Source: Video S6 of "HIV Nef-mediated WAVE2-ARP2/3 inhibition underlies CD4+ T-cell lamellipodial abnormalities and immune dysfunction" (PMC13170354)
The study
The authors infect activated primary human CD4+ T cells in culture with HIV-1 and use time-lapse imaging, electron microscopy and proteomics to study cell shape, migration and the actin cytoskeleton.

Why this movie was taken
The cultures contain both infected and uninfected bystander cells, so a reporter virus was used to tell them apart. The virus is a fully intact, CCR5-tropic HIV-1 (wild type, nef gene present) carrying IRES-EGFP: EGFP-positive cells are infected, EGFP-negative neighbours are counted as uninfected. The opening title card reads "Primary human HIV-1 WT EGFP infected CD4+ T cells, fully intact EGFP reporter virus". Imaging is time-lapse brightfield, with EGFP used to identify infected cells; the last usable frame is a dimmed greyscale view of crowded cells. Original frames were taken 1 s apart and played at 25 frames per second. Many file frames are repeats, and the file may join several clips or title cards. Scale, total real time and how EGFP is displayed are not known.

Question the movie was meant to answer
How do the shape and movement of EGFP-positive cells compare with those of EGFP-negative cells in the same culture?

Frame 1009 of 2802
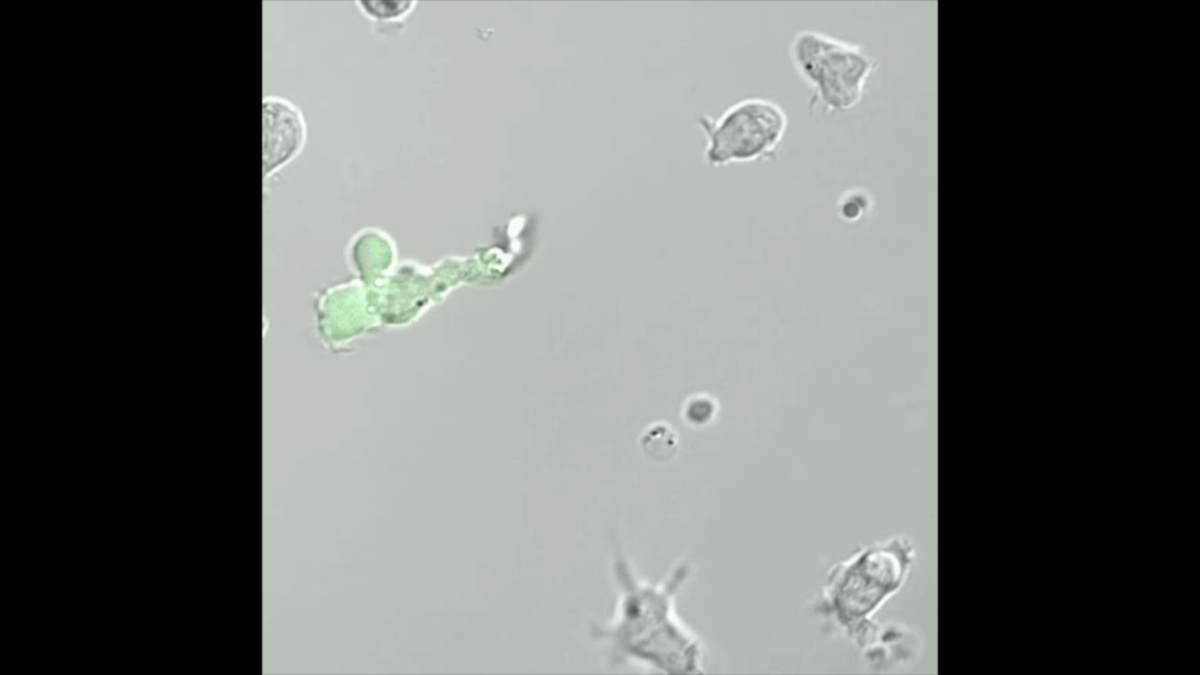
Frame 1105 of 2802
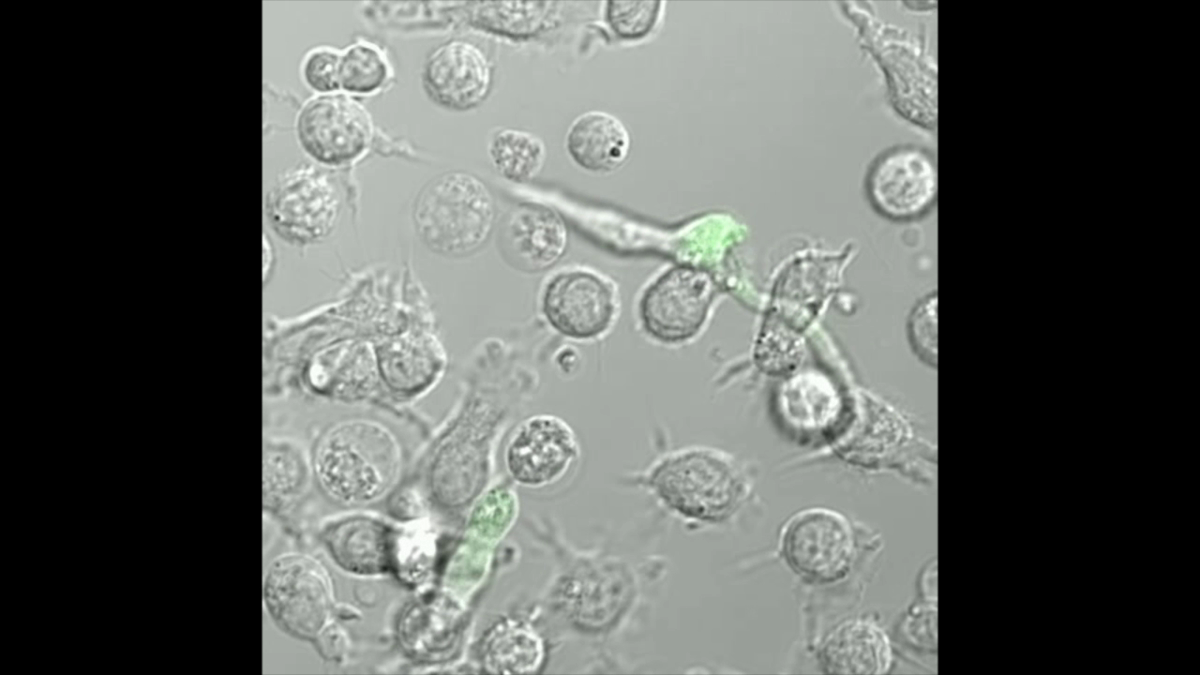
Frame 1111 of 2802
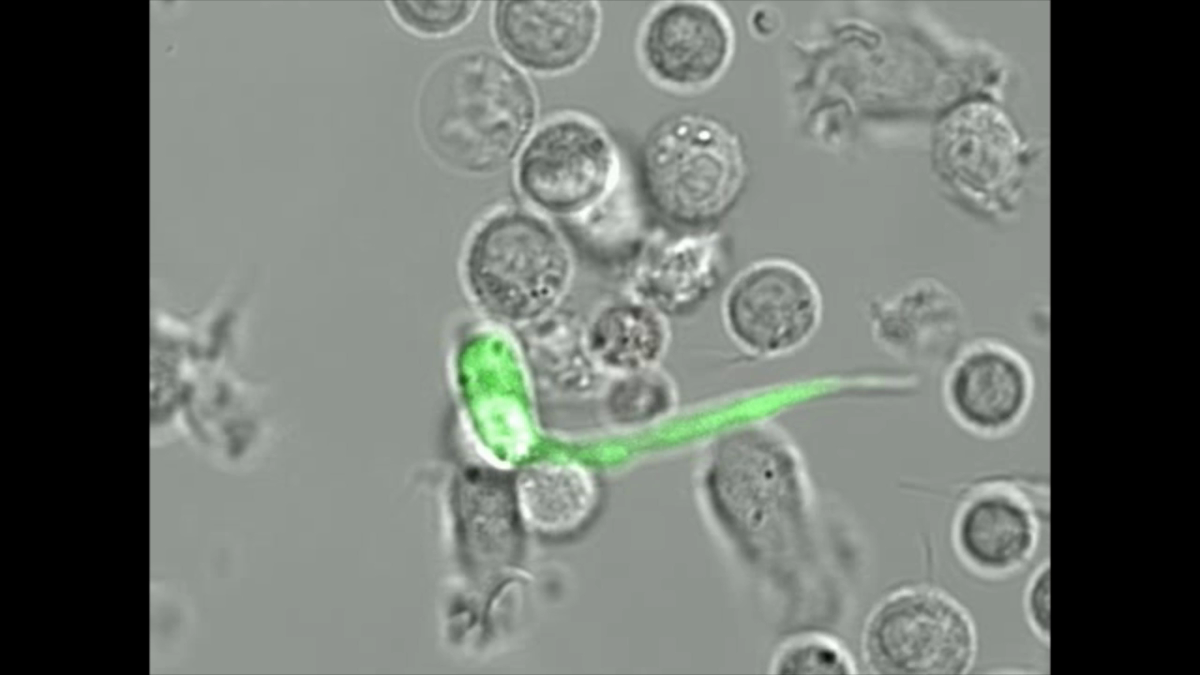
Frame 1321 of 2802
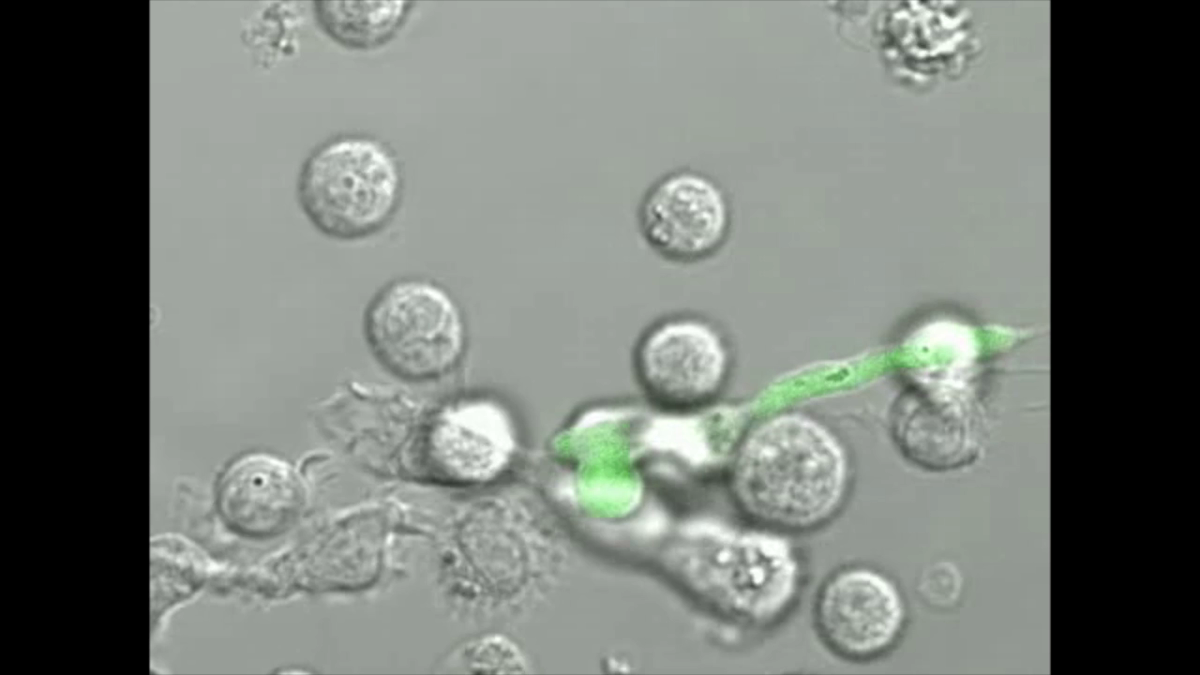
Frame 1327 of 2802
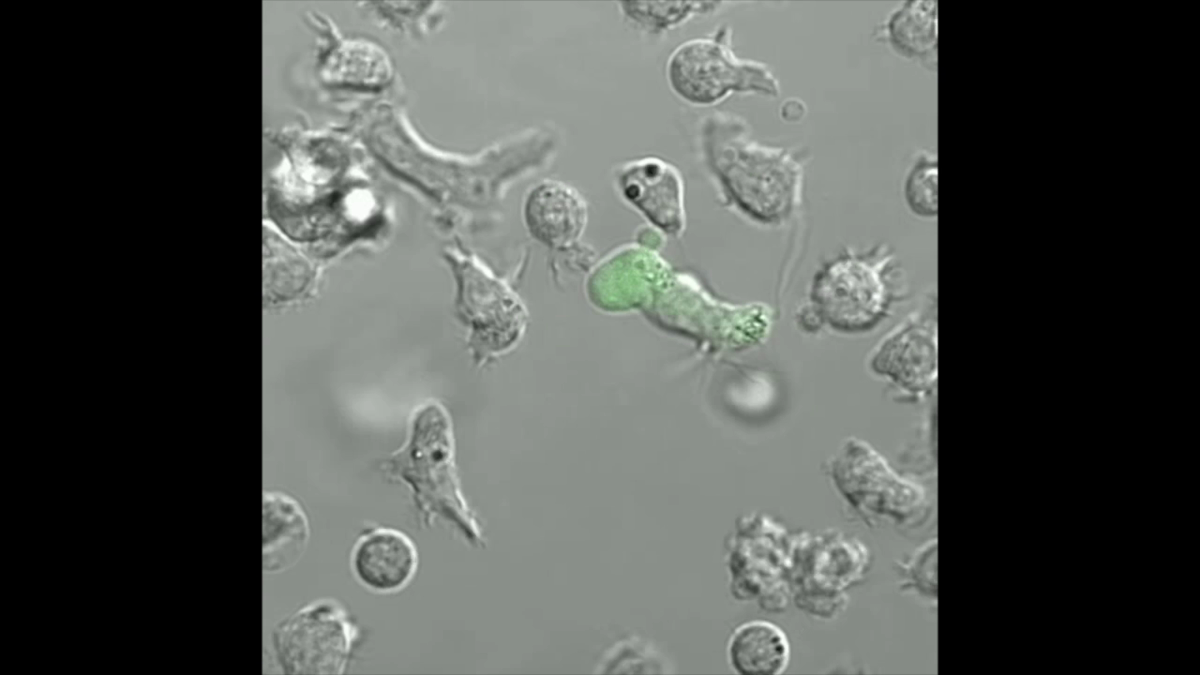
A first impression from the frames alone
Very long arms may be overextended, cytoplasm-fed fronts and not stuck rears. At 1111-1115 a compact, granule-containing body joins an arm of about four round-cell diameters that is nearly as EGFP-rich as the body; the body then empties toward the bend as the arm thickens. A stuck, passively stretched rear should thin. At 1105 a small body lies between two opposite arms, so the cell may be running two fronts at once. No EGFP-negative neighbour in the same view at 1111 has a comparable arm. That the arm acts as a front is inference; anchored tips and small syncytia remain possible.

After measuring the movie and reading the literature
Long arms on HIV-infected T cells, already named "Rhino"
Three clips of HIV-infected T cells show arms several cell widths long, a shape the authors already describe and count as an abnormal front end; in only one clip does the cell body shift into its arm, and whether the arms here are fronts or stretched rears was not tested with markers.

No test that would settle front against rear (nucleus, centrosome or uropod label, tip adhesion, fusion block) exists for these EGFP cells. What follows is shape and fluorescence only.

A T cell crawling on fibronectin normally has a broad flat front and a short granular tail, the uropod. In three clips between frames 1046 and 1321, an EGFP-positive, HIV-infected cell carries an arm several cell widths long. The first reader proposed overextended fronts fed with cytoplasm, not stuck rears.

The arms are real, in 3 of 3 clips. At 1111 the arm is about four round-cell diameters long. The feeding claim rests on 1 of 3. In 1111-1191, over about 1126-1181 and not 1111-1115, the body shrinks, EGFP passes the bend and the arm thickens by about a fifth. In 1046-1106 the arm narrows and dims instead. In 1196-1321 arm EGFP disappears and returns while the arm stays visible, a confocal-plane effect. Even in the favourable clip the tip does not advance, and the arm shortens to about 0.7 of its length, which at constant volume would widen it just as much. A jump at 1191/1196 also means the later clip is not a sequel.

The central idea is already the paper's. The authors call this 'Rhino', count it, report less of it without Nef, and state that it is the leading edge and not a uropod retraction defect. Video S3 shows similar cells with dyes almost entirely in the round body, under a card reading 'Lamellipodial extension, not uropod elongation', and TEM shows an organelle-poor extension. A few MitoTracker specks near arm tips in S3 go against 'void of organelles'. Fig 3A prints what is evidently the cell at 1196.

What is left is modest. In 2 of 3 clips the cell looks two-ended: two arms at 1046-1106, and a smooth blebbing lobe, granular middle and arm at 1196-1321, which the Fig 3A cartoon leaves out. To the eye the latter arm holds granules, but the granule count did not show enrichment. A front with a stretched rear, two fronts, or a small syncytium, known to elongate in gels and lymph nodes, all remain. Long arms are also not exclusive to EGFP-positive cells: EGFP-negative ones occur in at least three other stretches of this movie, though weak EGFP could explain them.

Verdict: observation partly confirmed; front reading likely for one cell and already published; feeding unproven; two-front reading open.

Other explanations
(1) Stretched or anchored uropod: about 25% for 1111-1191, about 45% for 1196-1321. For: at 1196-1321 the arm lies beyond the granular mass, dark granules are visible in it, and the opposite lobe changes shape and blebs like a front; the EGFP cell at 1601-1701 has a blebbing front and thin rear arms. Against: S3 labels and TEM, in other cells; and the granule count did not show the 1196-clip arm to be granule-rich (dark fraction 12-25% in four of five frames, at or below the left lobe's 26-32%; 48% at 1241). (2) Arm shortening at constant volume, not feeding: about 50%. Length x0.7 and width x1.2 fit. Against: the body also loses EGFP. (3) Focus or optical section causing the EGFP change: certain at 1281-1301; about 20% as sole cause in 1111-1191, where the brightfield outline also changes. (4) Small syncytium or two overlapping cells: about 20% for 1046-1106 and 1196-1321. For: two masses joined by a thin neck. Against: no fusion seen; no nuclear label either way. (5) Front plus uropod rather than two fronts at 1046-1106: about 45%. The left arm is granular at its base and faintly green.

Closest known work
Nearest: PMC13170354 (the source, opened): same cell type, one of the same cells, and the same claim that the arm is the front. What is left: the two-ended layout, in 2 of 3 clips, and the single body-to-arm shift. Nearest outside paper: PMC4690882 (opened in part): infected primary T cells and small syncytia with very elongated, switching shapes in 3D gels and lymph node, not seen by them in 2D; syncytia are identified by nuclei and not read as a lamella. PMC7265309 (opened in part): dendritic cells that fail to retract competing protrusions become entangled; other cell type and cause. PMC10150694 (abstract only): neutrophil-like cells with competing fronts. PMC2965768 (abstract only): HIV Gag at T-cell uropods. Env-dependent uropod elongation (ref 49) is known here only through the source text.

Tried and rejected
Joining 1111-1191 and 1196-1321 as one history: rejected, splice or jump. Phase correlation and template tracking for drift: weak, floating cells move on their own. High-pass dark-pixel and spot counts for granules: dominated by halos, and went against the visual impression of a granule-rich arm in 1196-1321. EGFP amount as a flow readout in 1196-1321: rejected because of optical sectioning. Delta-Nef comparison: by frames, not cells; different zooms, and most WT clips overlap delta-Nef. Searches for Env-dependent uropod elongation and WAVE-loss 'rhino' leukocytes found no closer open paper.

